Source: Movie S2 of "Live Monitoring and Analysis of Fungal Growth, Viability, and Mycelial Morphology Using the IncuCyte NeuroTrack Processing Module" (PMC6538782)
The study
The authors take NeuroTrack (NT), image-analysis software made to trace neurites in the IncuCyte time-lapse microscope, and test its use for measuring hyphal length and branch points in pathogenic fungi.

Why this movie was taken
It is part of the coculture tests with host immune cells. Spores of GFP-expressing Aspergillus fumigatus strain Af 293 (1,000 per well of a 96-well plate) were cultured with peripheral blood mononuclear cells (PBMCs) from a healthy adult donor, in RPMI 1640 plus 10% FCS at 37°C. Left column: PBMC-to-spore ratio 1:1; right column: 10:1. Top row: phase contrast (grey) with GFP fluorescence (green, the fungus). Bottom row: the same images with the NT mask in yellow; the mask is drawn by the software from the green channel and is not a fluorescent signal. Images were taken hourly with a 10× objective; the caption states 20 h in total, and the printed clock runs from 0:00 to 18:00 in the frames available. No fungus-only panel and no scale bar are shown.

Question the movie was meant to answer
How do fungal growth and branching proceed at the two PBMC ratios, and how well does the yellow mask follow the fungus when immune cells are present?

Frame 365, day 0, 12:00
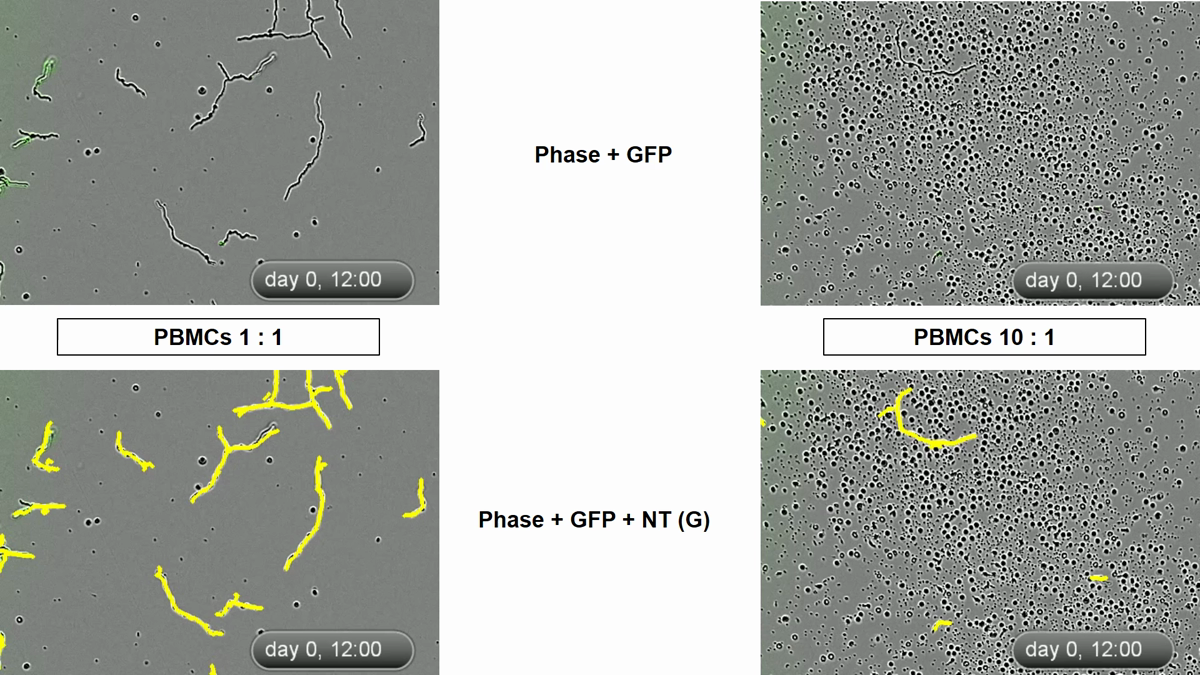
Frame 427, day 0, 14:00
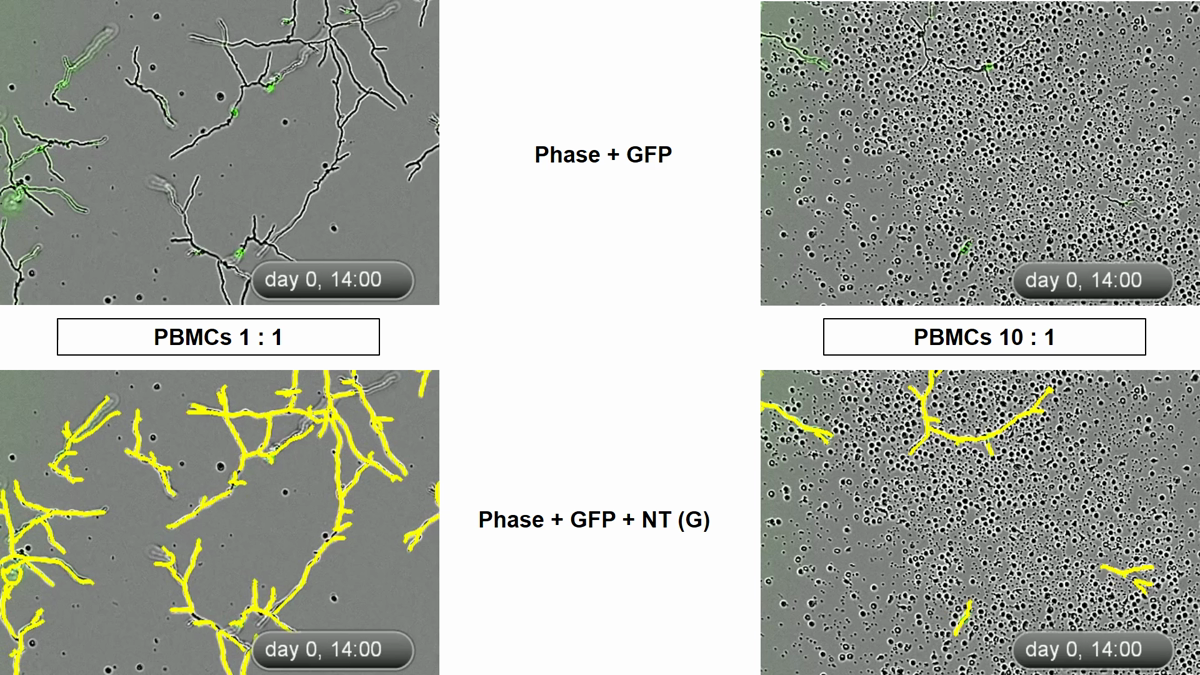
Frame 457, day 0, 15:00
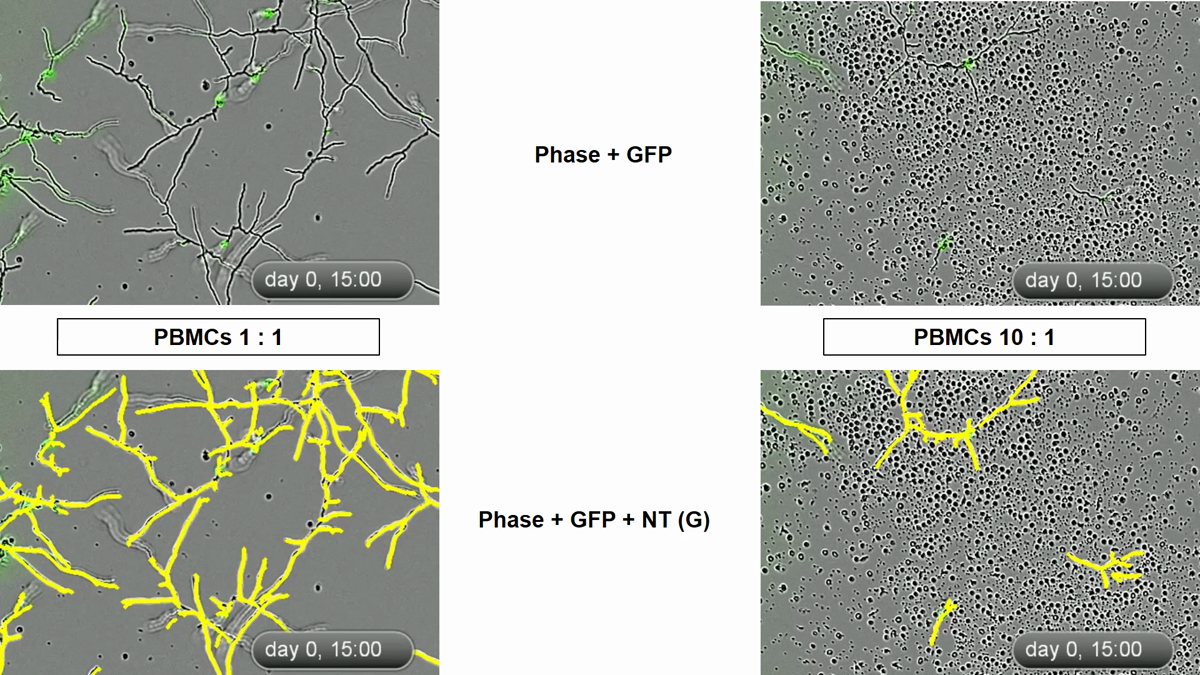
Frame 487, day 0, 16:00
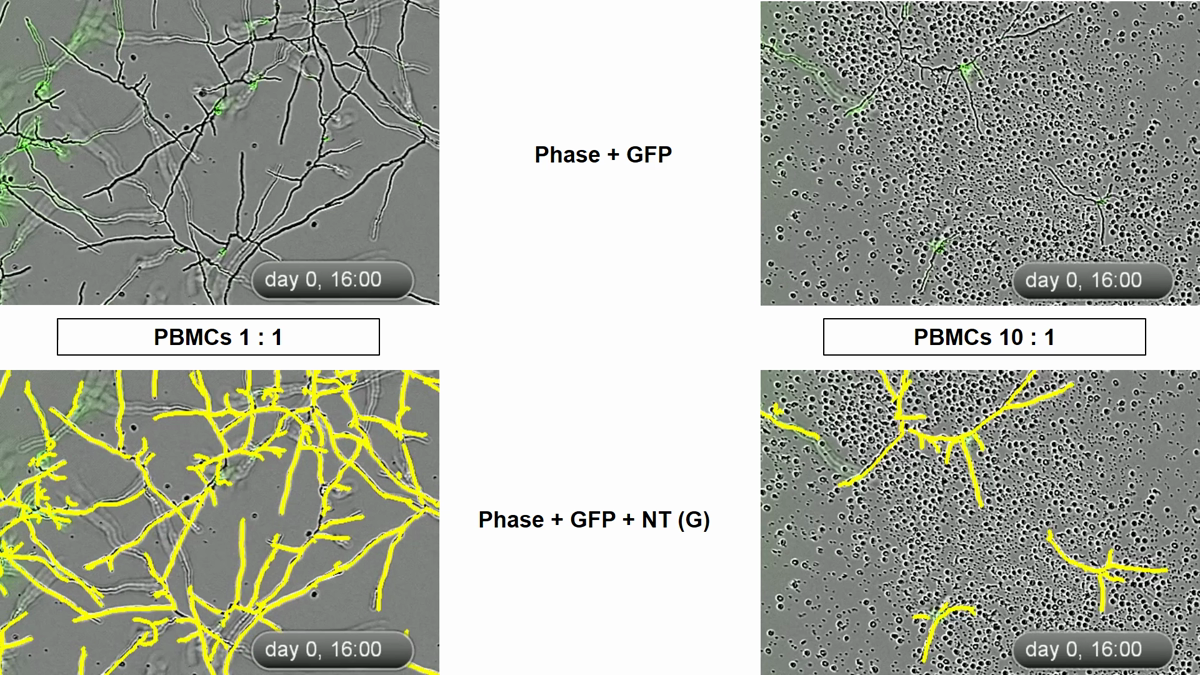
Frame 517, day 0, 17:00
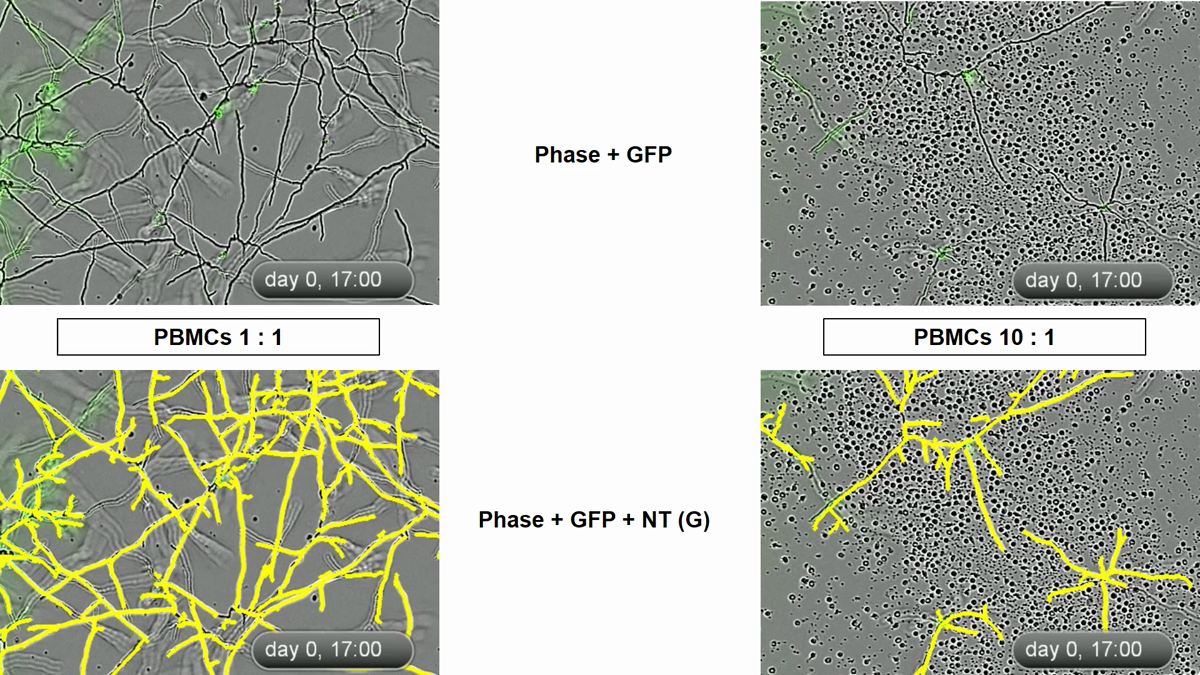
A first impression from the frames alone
The two late-germinating fungi at 10:1 become compact, star-shaped colonies with many arms, while the early spore makes one long axis before branching. Seen: the main 10:1 fungus forms a single long arc from 9:00 to 13:00 and branches later. The lower-right fungus shows several arms from one point at about 13:00-14:00, soon after it starts elongating, and at least five or six by 17:00-18:00. The lower-left fungus is traced as a fork, then an X-shaped body, with a fan of defocused hyphae. Established: contact with phagocytes, especially neutrophils, has been reported to induce extra branching in A. fumigatus. Inference: a long hold before outgrowth among dense PBMCs may leave a spore with several competing polarity sites. Alternatively, each star is a clump of conidia, perhaps gathered by one monocyte. The notes describe the delay but do not link it to colony shape. Only two late fungi are available, and PBMC bodies could make the mask over-fork.

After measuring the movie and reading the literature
Starry late mould colonies are probably ordinary
One of two mould colonies that sprouted late among many human blood cells clearly became star-shaped, but the same mould makes such stars with no blood cells, mostly from what look like clumped spores, so the delay is probably not the cause.

Aspergillus fumigatus spores swell, push out a germ tube, then add tubes and branches. The first reader proposed that spores delayed among dense PBMCs grow as stars.

What could not be tested comes first. Spores at the two 10:1 origins are 2-3 pixels wide and cannot be counted, and the movie has no matched fungus-only panel. The cause of these two colonies is therefore untested.

What is seen is narrower than the claim. One of two late fungi is a clear star. The lower-right fungus starts about 3-4 h after the early one, shows a second arm by 12:00 and has five to six arms in phase at 17:00-18:00, although the mask forks falsely at 15:00. The lower-left fungus keeps one axis to 16:00 with an out-of-focus tuft behind it, and looks like an X only at the end. The early fungus does make a long axis first, branching at 13:00.

Stars do not need PBMCs. In Movie S1, 8 of 10 objects that look multi-bodied at the start have four or more arms by 3:00, one is ambiguous and one has three; 0 of 6 isolated bodies that were still round, hence late, are stars at 3:00. These objects were picked by eye, not blind, the round ones are also shorter, and two of them have three or four close arms by 4:00-5:00. The paper's Fig 2, Fig S1A and Fig S2 show stars of ten or more arms among unbranched germlings, and Fig 5A shows a many-armed fungus without PBMCs.

Some results lean the other way. At 1:1 only one clear star and one borderline case occur among about ten fungi at 13:00. The lower-right fungus has seven mask tips at 159 pixels, the top of the 1:1 range, against five for the early fungus at 161. Its second arm came after 2-3 h, against 5 h.

The nearest paper opened, PMC7825634, reports asynchronous germination and mostly two or three tubes per conidium, rarely four. Five to six arms thus suggest clumped spores or early branching. PMC5261818 finds contact branching mainly with neutrophils, and weakly with mononuclear cells; it also shows that stalled tips branch on resuming, which keeps the delay idea conceivable.

I put ordinary multi-spore or multi-tube origin at about 75% and the delay effect at under 10%. The source paper reports the 3-h delay but, in passages searched, not colony shape. Interest is low.

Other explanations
1. Delay among PBMCs leaves several polarity sites (first reader). For: lower right is late and starry (1 of 2), with a shorter gap to its second arm; stalled hyphal tips branch on resuming growth in PMC5261818. Against: 0 of 6 late round S1 spores are stars at 3:00; lower left makes one axis first. About 8%.
2. Conidia gathered by a phagocyte. For: a doublet near the mask at 3:00. Against: only one dot discernible at 4-6 h; no gathering seen; clusters exist without PBMCs. About 7%.
3. Contact branching by PBMCs. For: cells touch all 10:1 fungi. Against: in PMC5261818 monocytes, macrophages and lymphocytes caused tip branching at less than half the neutrophil rate and no lateral branching; the early fungus lies among as many cells. About 6%.
4. Mask over-forking. For: false forks at 13-15 h, and the paper itself marks false branch points in Fig S1A. Against: five to six arms are real in phase at 17-18 h. About 4% as the full account.

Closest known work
PMC7825634 (opened, passages; nearest): A. fumigatus germinates asynchronously; at 16 h 4% of conidia had one tube, 51% two, 44% three, 2% four, without immune cells. Same: late spores and several tubes per conidium. Differs: minimal medium, other strain, no PBMCs, arm number not tied to delay in passages read; five to six arms from one conidium is above its range, which favours a clump or early branching here.
PMC5261818 (opened, passages): neutrophils, obstacles and cold pauses induce branching; mononuclear cells weakly and only at tips. Differs: growing hyphae, not delayed spores.
PMC10849972 and PMC9363317: search abstract openings only.
Left as new: only the untested idea that delay shortens the gap between first and later arms.

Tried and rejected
Tips per mask length: at 100-180 px 3-7 tips at 1:1 (12 component measurements, the same fungi repeated over hours) and 3-9 in S1 (12); lower right 7 at 159 px, some false, is at the top of the 1:1 range, early fungus 5 at 161 px. This leans slightly towards the first reader. The circle-crossing index was too noisy (early fungus 8). Scale: a first width check failed by threshold; repeated, hyphal width is 1.89 px in S1 and 2.09 px at 1:1, so scales are similar but not proven equal. S1 uses 10^4 spores, RPMI plus glucose without serum, and its clock starts with many spores already germinated. Spore counting at the 10:1 origins failed.

